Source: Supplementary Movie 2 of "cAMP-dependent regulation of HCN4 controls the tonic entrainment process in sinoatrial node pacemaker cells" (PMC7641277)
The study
The authors use a knockin mouse line, HCN4FEA, whose HCN4 pacemaker channels cannot respond to cyclic AMP (mutations Y527F, R669E, T670A), to ask what cAMP regulation of this channel does in the sinoatrial node, the heart's pacemaker tissue.

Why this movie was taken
It is one of a set of calcium recordings from intact sinoatrial node explants, in which pacemaker cells remain connected to each other. This one is from an HCN4FEA explant; other movies show wild type and wild type given a peptide that blocks cAMP regulation of HCN channels. The tissue, from 12-week-old female mice, is loaded with the calcium dye Fluo-4 AM (green, brighter when calcium rises) and kept at 28 °C in blebbistatin. Single panel, laser scanning confocal, 20x water lens. Methods give 10 s per recording at 28 frames/s, which fits the 289 frames. No clock or scale bar is visible in the frames shown; the methods give the field only as "440 µm²". Whether this is the head, body or tail of the node is not stated.

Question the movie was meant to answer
How does calcium change over time in the individual cells of this tissue, and how does each cell's signal relate to that of its neighbours?

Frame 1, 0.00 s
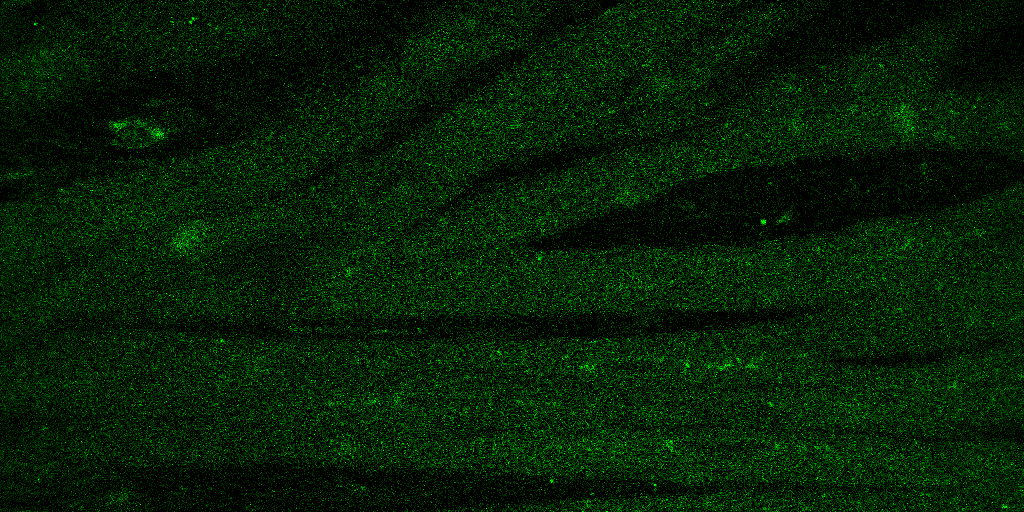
Pacemaker cells of the sinoatrial node lie here as long, nearly parallel strands, still joined to their neighbours, probably through the sparse, low-conductance gap junctions known from other work. Normally, each cell depolarizes slowly between beats, driven partly by HCN4 current and partly by calcium released from the sarcoplasmic reticulum and extruded by the sodium-calcium exchanger. At threshold, L-type channels open, ryanodine receptors release more calcium, and Fluo-4 brightens throughout the cell; SERCA and the exchanger then restore the low level. cAMP normally helps HCN4 open at less negative voltages. In this tissue HCN4 still responds to voltage but not to cAMP, so the recording can show whether connected cells still fire together or whether some fall silent or signal differently. Blebbistatin is there to inhibit myosin and limit contraction.

At this moment most cells look near diastolic calcium: Fluo-4 is dim along the strands, with no cell in a full transient. It is not quite even: small patches stand out within a few strands, the clearest in the upper strand nearest the ring-shaped cell. They are probably local releases through clustered ryanodine receptors. The dark spindle between two strands could be extracellular space or a poorly loaded or low-calcium cell. The small bright ring around a dark centre is probably a non-myocyte with dye around its nucleus. One frame cannot distinguish resting cells from silent ones.

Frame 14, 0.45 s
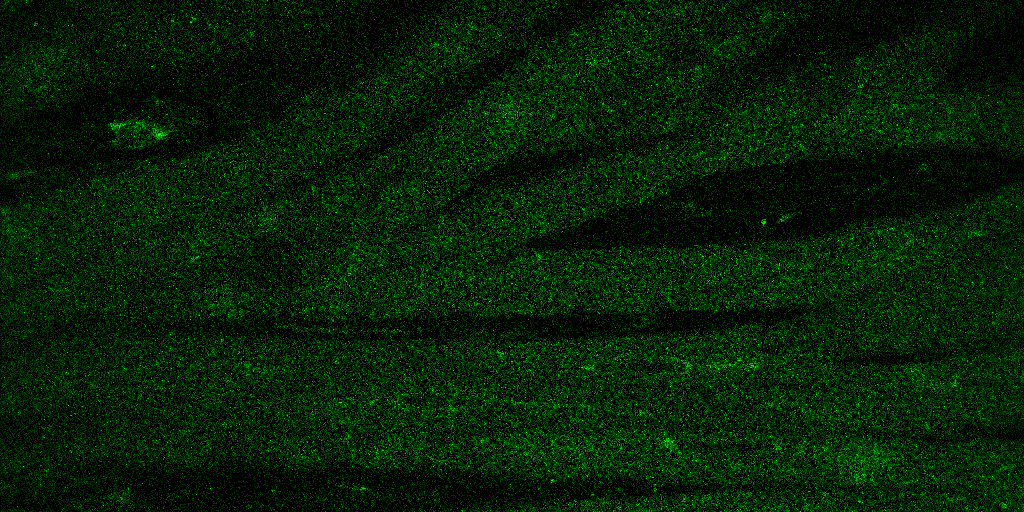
The connected cells fire together: at about 0.14 s Fluo-4 starts rising, by 0.17 s almost every strand is bright, and by 0.31 s calcium is close to diastolic again. So most of these cells were resting, not silent, and HCN4 without cAMP regulation still permits a shared beat. The rise is probably action-potential-triggered entry amplified by ryanodine receptors, the fall SERCA and exchanger removal. The lower strands appear to brighten first, but line-by-line scanning within each frame could produce that order, so it does not establish a conduction direction.

Before the beat, calcium is released locally at changing sites: between 0.03 and 0.10 s one release grows in an upper strand near the strand junction and another shifts along a strand above the spindle, while patches present at 0.00 s fade. Two patches are back at 0.45 s, suggesting stores are again able to release.

The dark spindle stays dark throughout, so it is extracellular space or a cell that did not join the beat. The ring-shaped cell shows no clear transient, supporting a non-myocyte, but it is pulled aside as calcium peaks. Residual contraction, here or in adjoining tissue, therefore persists under blebbistatin.

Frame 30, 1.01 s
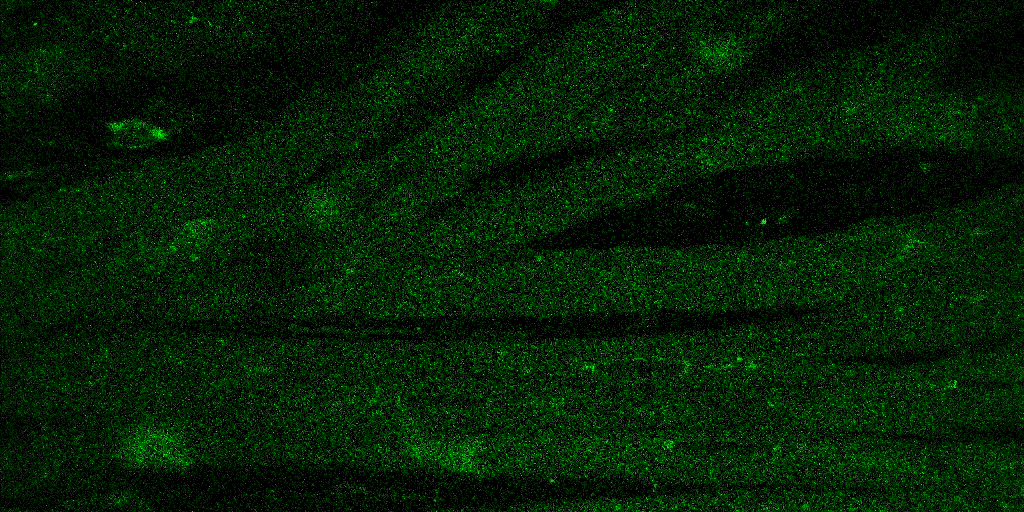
The connected cells fire a second shared beat. Fluo-4 is low along most strands at 0.56 s, high in nearly all of them at 0.62 s, mostly down by 0.73 s and near diastolic by 0.83 s. The first beat peaked at about 0.17 s, so the interval is 0.45 s, or near 133 beats per minute at 28 °C, though two beats do not establish a steady rhythm.

Between beats, cells release calcium locally, and some releases become waves. In an upper strand a patch that appears at 0.49 s grows through 0.56 s and by 0.59 s has parted into two fronts around a dimmer centre, as if ryanodine receptors recruit neighbours in both directions while the origin recovers. The shared beat then follows, and the swept area brightens less than it does in the first beat, probably because its stores or receptors have not recovered.

Few patches are visible from 0.73 to 0.87 s, probably while stores refill, but several are present at 1.01 s. Two lie close to the sites active at 0.56 s, so some cells release repeatedly. In other work, late releases drive inward exchanger current that helps depolarization (PMC3695077). Here that link is only a guess, since the next beat has not started.

The dark spindle again fails to brighten, which still does not separate a silent cell from extracellular space.

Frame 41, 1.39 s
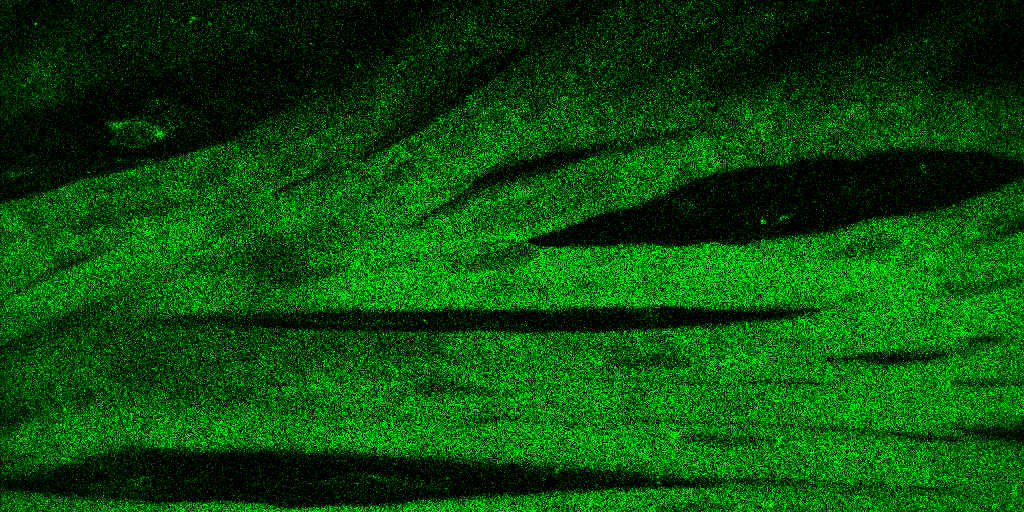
The connected cells fire a third shared beat and then begin a fourth early. Fluo-4 rises in nearly all strands by 1.08 s, is mostly down by 1.15 s and near diastolic from about 1.25 to 1.32 s, then rises again by 1.39 s. This interval is about 0.3 s, against 0.45 s before the two previous beats, so the rate inferred earlier does not hold beat to beat.

The local releases at 1.01 s are swallowed by the third beat, and few if any broad patches return before the fourth. So visible releases here need not precede a beat. The early one may have been driven by membrane currents, by cells outside this field, or by releases too small or brief to see.

The fourth rise is mottled: sharply outlined, elongated areas within several lower strands lag their surroundings. The same areas stayed dim when the rise was caught at 0.14 and 1.04 s, after other diastoles. Fixed sites favour nuclei, where calcium rises late in other cardiomyocytes (PMC10046765), over ryanodine receptors still recovering from the short diastole. The dimmer upper strands may reflect line-by-line scanning.

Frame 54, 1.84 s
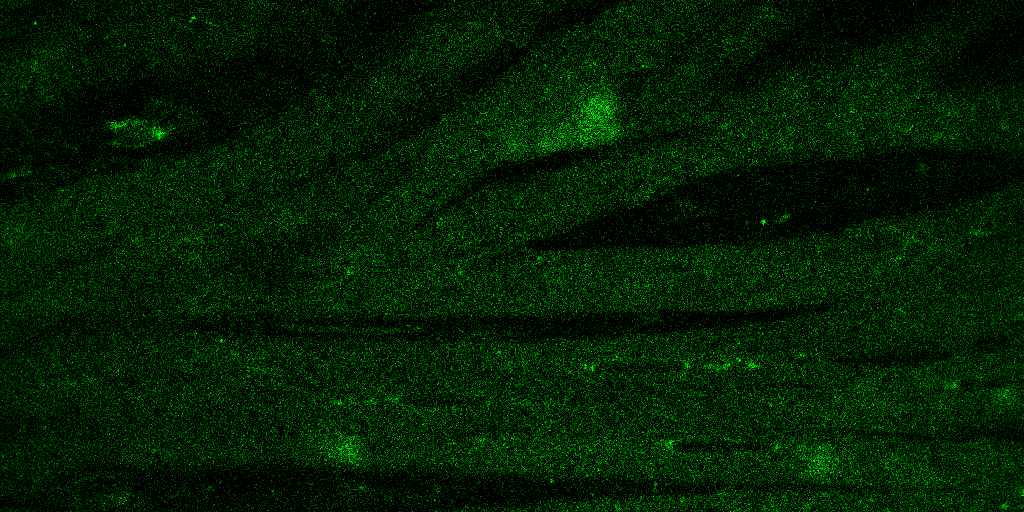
The connected cells finish the fourth shared beat, then enter a longer diastole in which calcium release resumes locally and becomes waves. The upper strands are bright by 1.46 s while the lower ones are already dimming; line-by-line scanning could account for much of that lag. By 1.60 s nearly all strands are close to diastolic, so the upper strands were late rather than left out. No fifth beat has begun by 1.84 s, about 0.45 s after the fourth began, so intervals remain uneven.

Faint releases appear from 1.70 s. One travels steadily along a lower strand through 1.84 s, at roughly 0.1 mm/s if the field is 440 µm wide, a pace that suits calcium waves better than an action potential. In an upper strand a patch that begins at 1.70 s brightens and by 1.84 s extends along the strand on both sides of its origin. In both, ryanodine receptors probably trigger their neighbours in turn, yet adjacent strands do not follow, so the wave stays within its cell or strand. Their return about 0.3 s after the beat fits stores needing time to refill. The fine, fixed bright points between strands persist throughout and are probably not releases.

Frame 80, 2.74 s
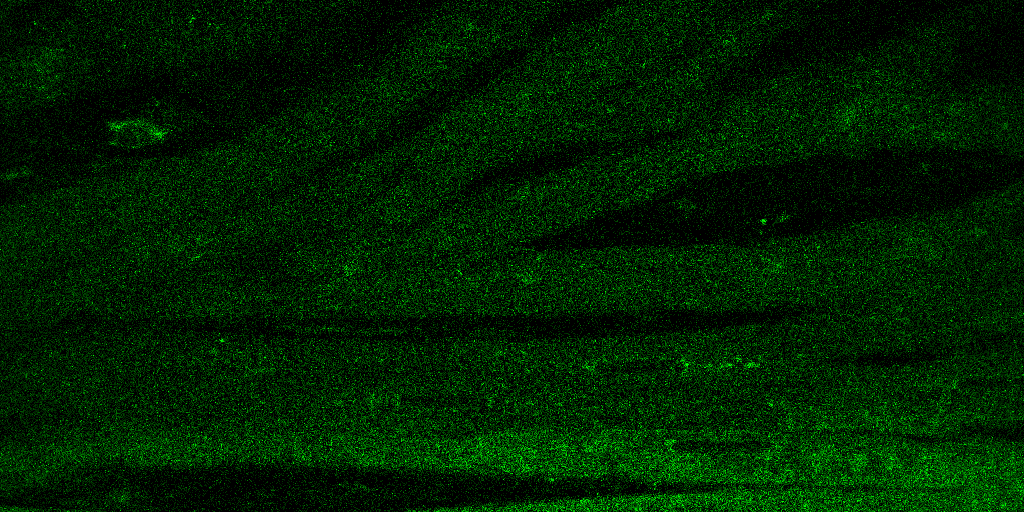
The connected cells fire a fifth beat at about 1.91 s and a sixth at 2.33 s, and start another that so far shows only in the lowest strands at 2.74 s. The fifth comes about 0.5 s after the early fourth beat; the later intervals are 0.42 and about 0.4 s, so the rhythm returns to near its earlier pace.

The upper-strand wave is overtaken by the fifth beat. At 1.88 s it has parted into two fronts moving away from each other along the strand, while the lower strands are already rising. The area it swept then brightens about a quarter less than in other beats, leaving a dim patch at 1.91 s. Its stores or ryanodine receptors probably had not recovered, yet the cell still joins the beat, so a cell carrying a wave is not a silent one.

Before the 2.33 s beat, compact releases appear in separate upper strands from 2.22 s, with one in a lower strand close to a site active at 1.84 s, so that cell probably releases repeatedly. Releases are scarce after the beat and return faintly in upper strands from about 2.6 s, again fitting refilling of stores. A small area where strands meet is dimmer than its neighbours in diastole and through the beats, probably because less cell lies in focus there. The lower-first onset recurs, and scan timing could still produce it.

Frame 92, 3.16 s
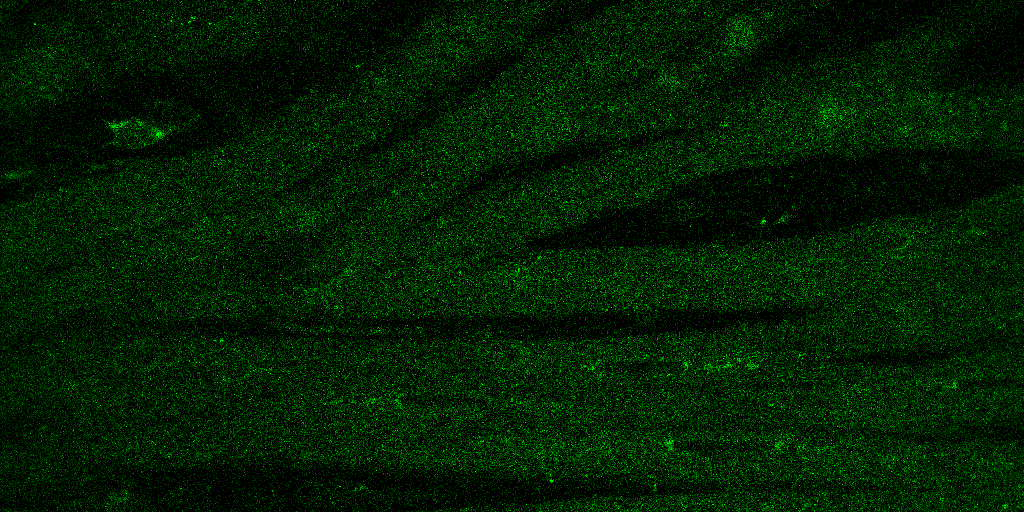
The connected cells complete the shared beat that began in the lower strands, then rest until calcium release resumes locally. The upper strands are bright at 2.81 s as the lower ones dim. Nearly all strands are close to diastolic by 2.95 s, and no new beat has begun by 3.16 s, about 0.4 s after this one started.

Local releases are sparse until 3.12 s, when patches appear together in several upper strands and a compact one in the strand below the spindle's tip. The compact one has faded by 3.16 s without spreading, while patches persist or appear in the upper strands. One of these lies close to the site active at 2.74 s, so that cell probably releases repeatedly once its store refills; its neighbours do not follow.

The ring-shaped cell shifts and the spindle narrows at 2.81 s, then both return, as they do with earlier beats. Residual contraction, here or in adjoining tissue, probably pulls them, so brief changes at strand edges may reflect motion. The area where strands meet is again dim in diastole as well as during the beat, favouring less cell or dye in focus over slow ryanodine-receptor recovery.

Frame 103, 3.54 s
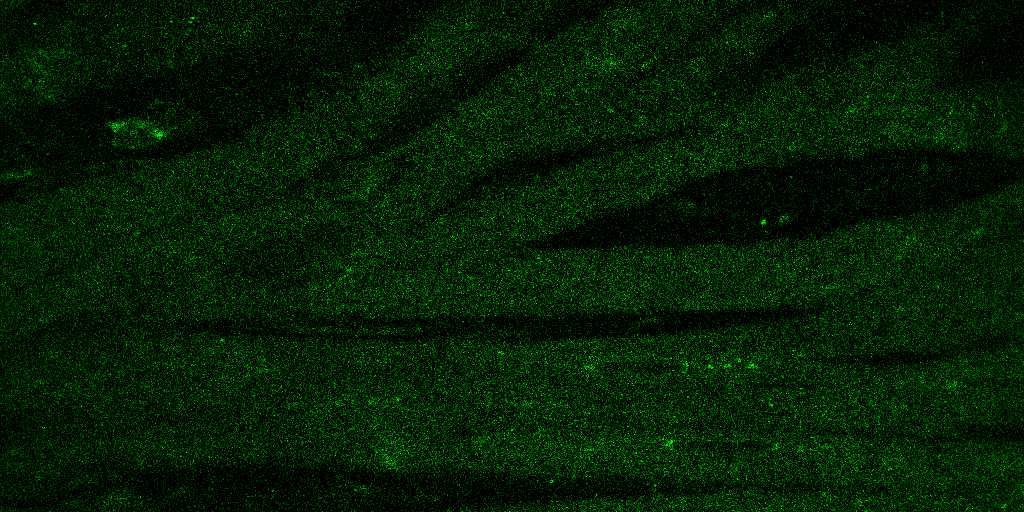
The connected cells fire another shared beat soon after the local releases at 3.16 s, then return to diastole. By 3.23 s nearly all strands are bright, the lower ones less so, probably because they are already declining as in earlier beats. Most calcium is gone by 3.30 s. This beat began about 0.45 s after the last, and no new one has started by 3.54 s. The spindle shortens with the beat and reopens, again indicating residual contraction.

Recovery is not uniform: patches in the strand beside the spindle and in a lower strand stay raised until about 3.33 s, perhaps through slower SERCA uptake or late ryanodine-receptor release there.

Local release then resumes at different sites, near the strand junction at 3.47 s and in the lowest strand at 3.54 s. The upper-strand sites active before the beat are not clearly back, so individual cells do not release reliably in every diastole. Those earlier releases preceded the beat, but that timing alone does not show they triggered it.

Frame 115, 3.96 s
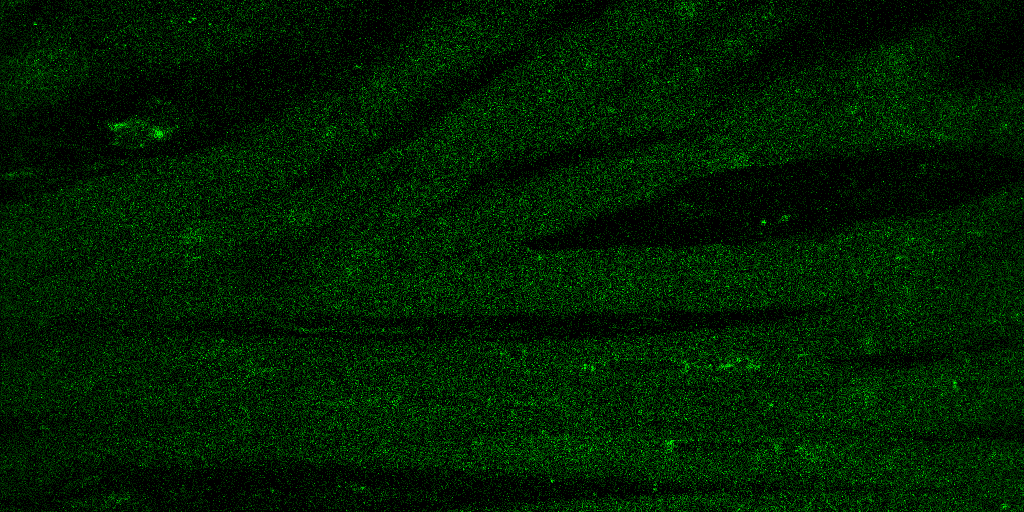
The connected cells fire another shared beat about 0.4 s after the last, and two upper-strand cells release calcium locally just before it reaches them. At 3.61 s the lower strands are already rising while the upper ones are still near diastolic, except for two compact, rounded releases, one in the strand along the upper side of the spindle. By 3.68 s the whole-cell transient has swallowed both. They are probably late-diastolic ryanodine-receptor releases, though the lower cells' rise in the same frame means they need not have triggered the beat.

At 3.61 s the rise is patchy where it meets the resting strands and more even farther down. That fits line-by-line scanning catching one rapid, near-simultaneous onset, with release starting at scattered sites, but conduction is not excluded.

Calcium is mostly down by 3.75 s and near diastolic by 3.82 s. Only faint patches are visible at 3.96 s, one near the earlier site beside the spindle, perhaps a repeat release as its store refills. No new beat has begun.

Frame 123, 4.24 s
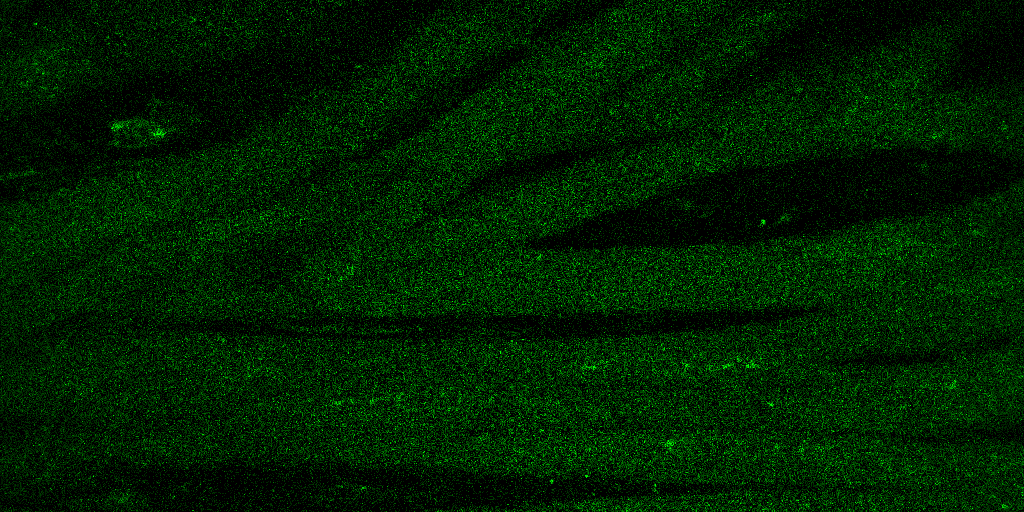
The connected cells fire another shared beat about 0.4 s after the last. Just before it, a faint release in the strand nearest the ring-shaped cell grows into a compact patch between 3.96 and 3.99 s, while a weaker one appears in a lower strand. The first lies where that strand also released at 0.00, 0.56 and 0.97 s, so this site recurs, though not before every beat. By 4.06 s both are lost in the whole-cell rise, so the order is again suggestive but not proof of triggering.

At 4.06 s small elongated areas within several strands stay dim, then fill by 4.10 s. They lie where similar areas lagged in earlier rises, as expected of nuclei, where calcium lags the cytoplasm. The spindle's tip retracts at 4.10 s, after calcium has risen, and reopens as calcium falls, as expected of residual contraction.

Calcium is mostly down by 4.20 s. By 4.24 s no clear new release is visible; a row of bright points in a lower strand is fixed and probably dye-rich structure. The cells therefore again pass through a quiet period after the beat, as expected while stores refill and ryanodine receptors recover.

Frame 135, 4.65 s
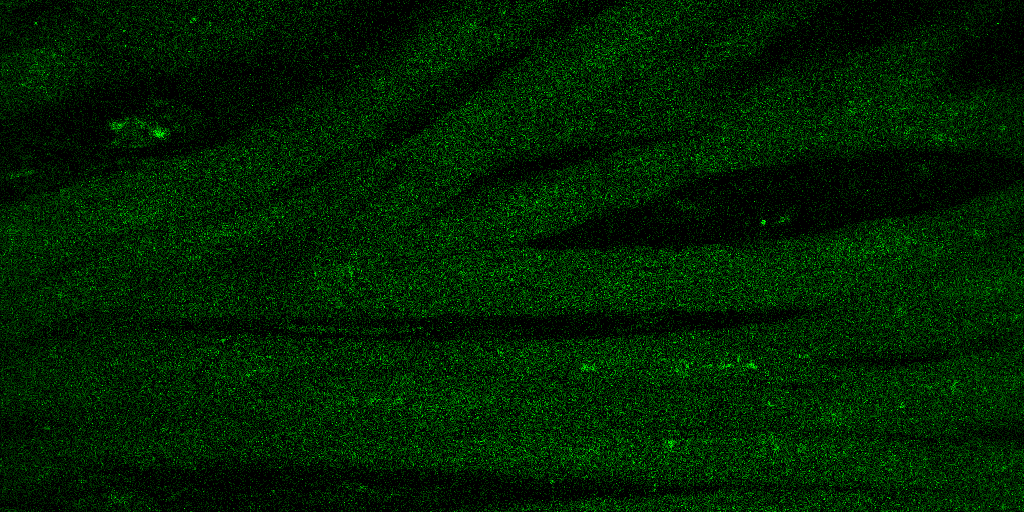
The connected cells fire another shared beat about 0.4 s after the last, following a strong build-up of local calcium release. At 4.38 s three patches appear in separate upper-strand cells. By 4.44 s one has grown into a bright patch elongated along its strand, one is weakening and one has gone. At 4.48 s, as the lower strands begin to rise, the bright patch has parted into fronts on either side of a dimmer centre. It is thus another wave spreading both ways along a strand, probably as ryanodine receptors recruit neighbours, and adjacent strands do not share it. Such release could drive inward exchanger current, but whether it helped trigger this beat remains a guess.

By 4.51 s nearly all strands are bright, while the area the wave swept reaches a smaller transient than in other beats. Local stores were probably partly spent or ryanodine receptors refractory, as after the waves at 0.59 and 1.88 s. Calcium is mostly down by 4.58 s and near diastolic at 4.65 s. The spindle again shortens with the beat.

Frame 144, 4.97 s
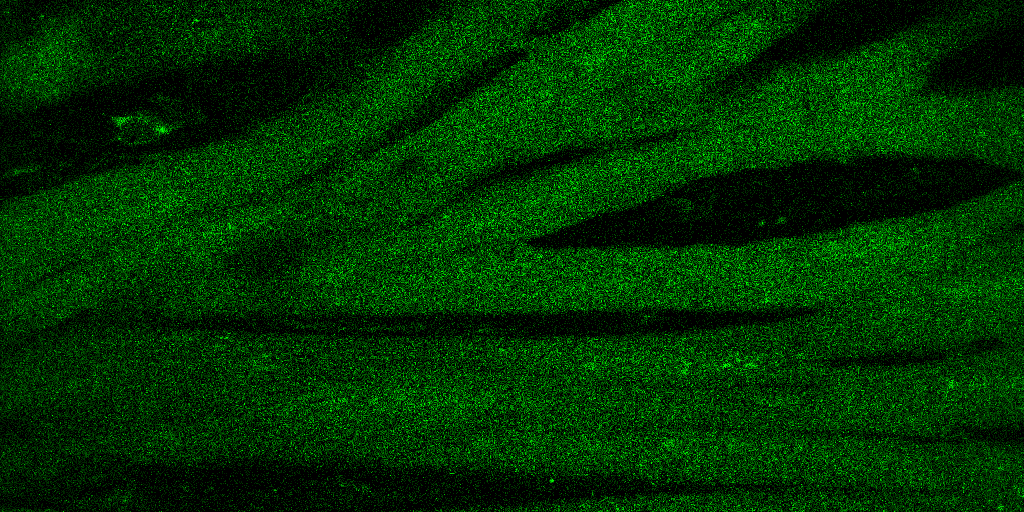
The connected cells fire another shared beat about 0.4 s after the last, preceded by local calcium releases in several separate cells. Calcium settles to diastolic by 4.76 s, and at 4.79 s a patch appears in an upper strand near the far end of the spindle. It has largely faded by 4.86 s with the tissue still at rest, so that release did not immediately set off a beat. By then a compact, rounded release has appeared near the strand junction, with fainter ones in other upper-strand cells. Such scattered timing suggests each cell's ryanodine receptors recover independently late in diastole, even though the beat itself is shared.

By 4.93 s nearly all strands are bright, and they are falling by 4.97 s. The small area beside the junction release stays dim, but it is dim in diastole too, so less cell in focus explains it better than spent stores.

The spindle again shortens, then reopens. A faint rounded structure inside it shows no clear transient, making interstitial space with a non-myocyte more likely than a silent pacemaker cell.

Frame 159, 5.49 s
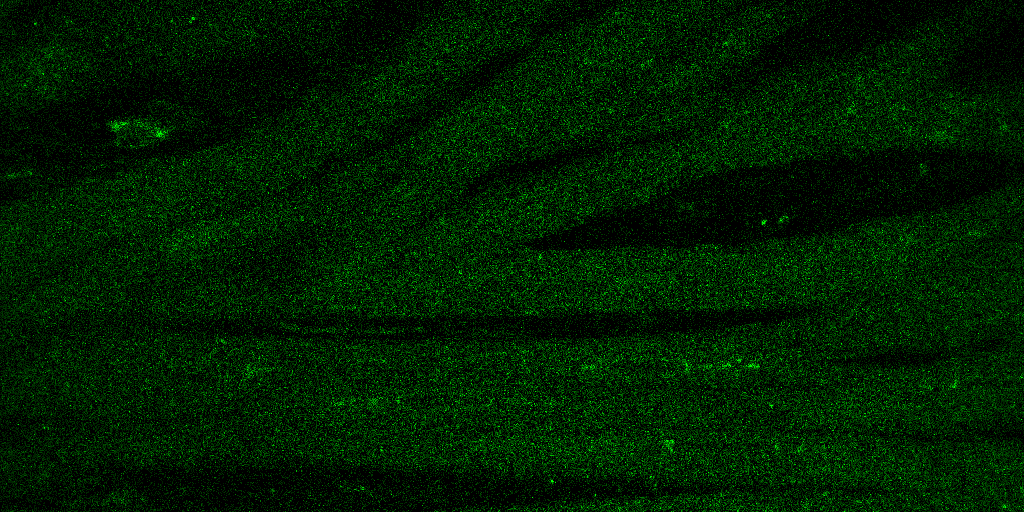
The connected cells fire another shared beat early, about 0.33 s after the last. Calcium is mostly down by 5.07 s and near diastolic at 5.14 s, with no clear broad release in the upper strands. By 5.21 s the lower strands are rising strongly, while the still-resting upper cells show a compact release above the strand junction and weaker ones farther along. Thus stores in some cells can release again even after this short diastole, though these releases need not have set the early beat's timing.

Within the rising lower strands, elongated areas stay dim, one sharply outlined, then fill by 5.31 s. They lie at the sites seen at 4.06 s and in earlier rises, which fits nuclear calcium lagging the cytoplasm better than late ryanodine-receptor release.

At 5.31 s the upper strands remain brighter than the lower ones; nearly all are close to diastolic by 5.42 s. Faint patches in separate strands at about 5.45 to 5.49 s probably mark returning local release; no new beat has begun.

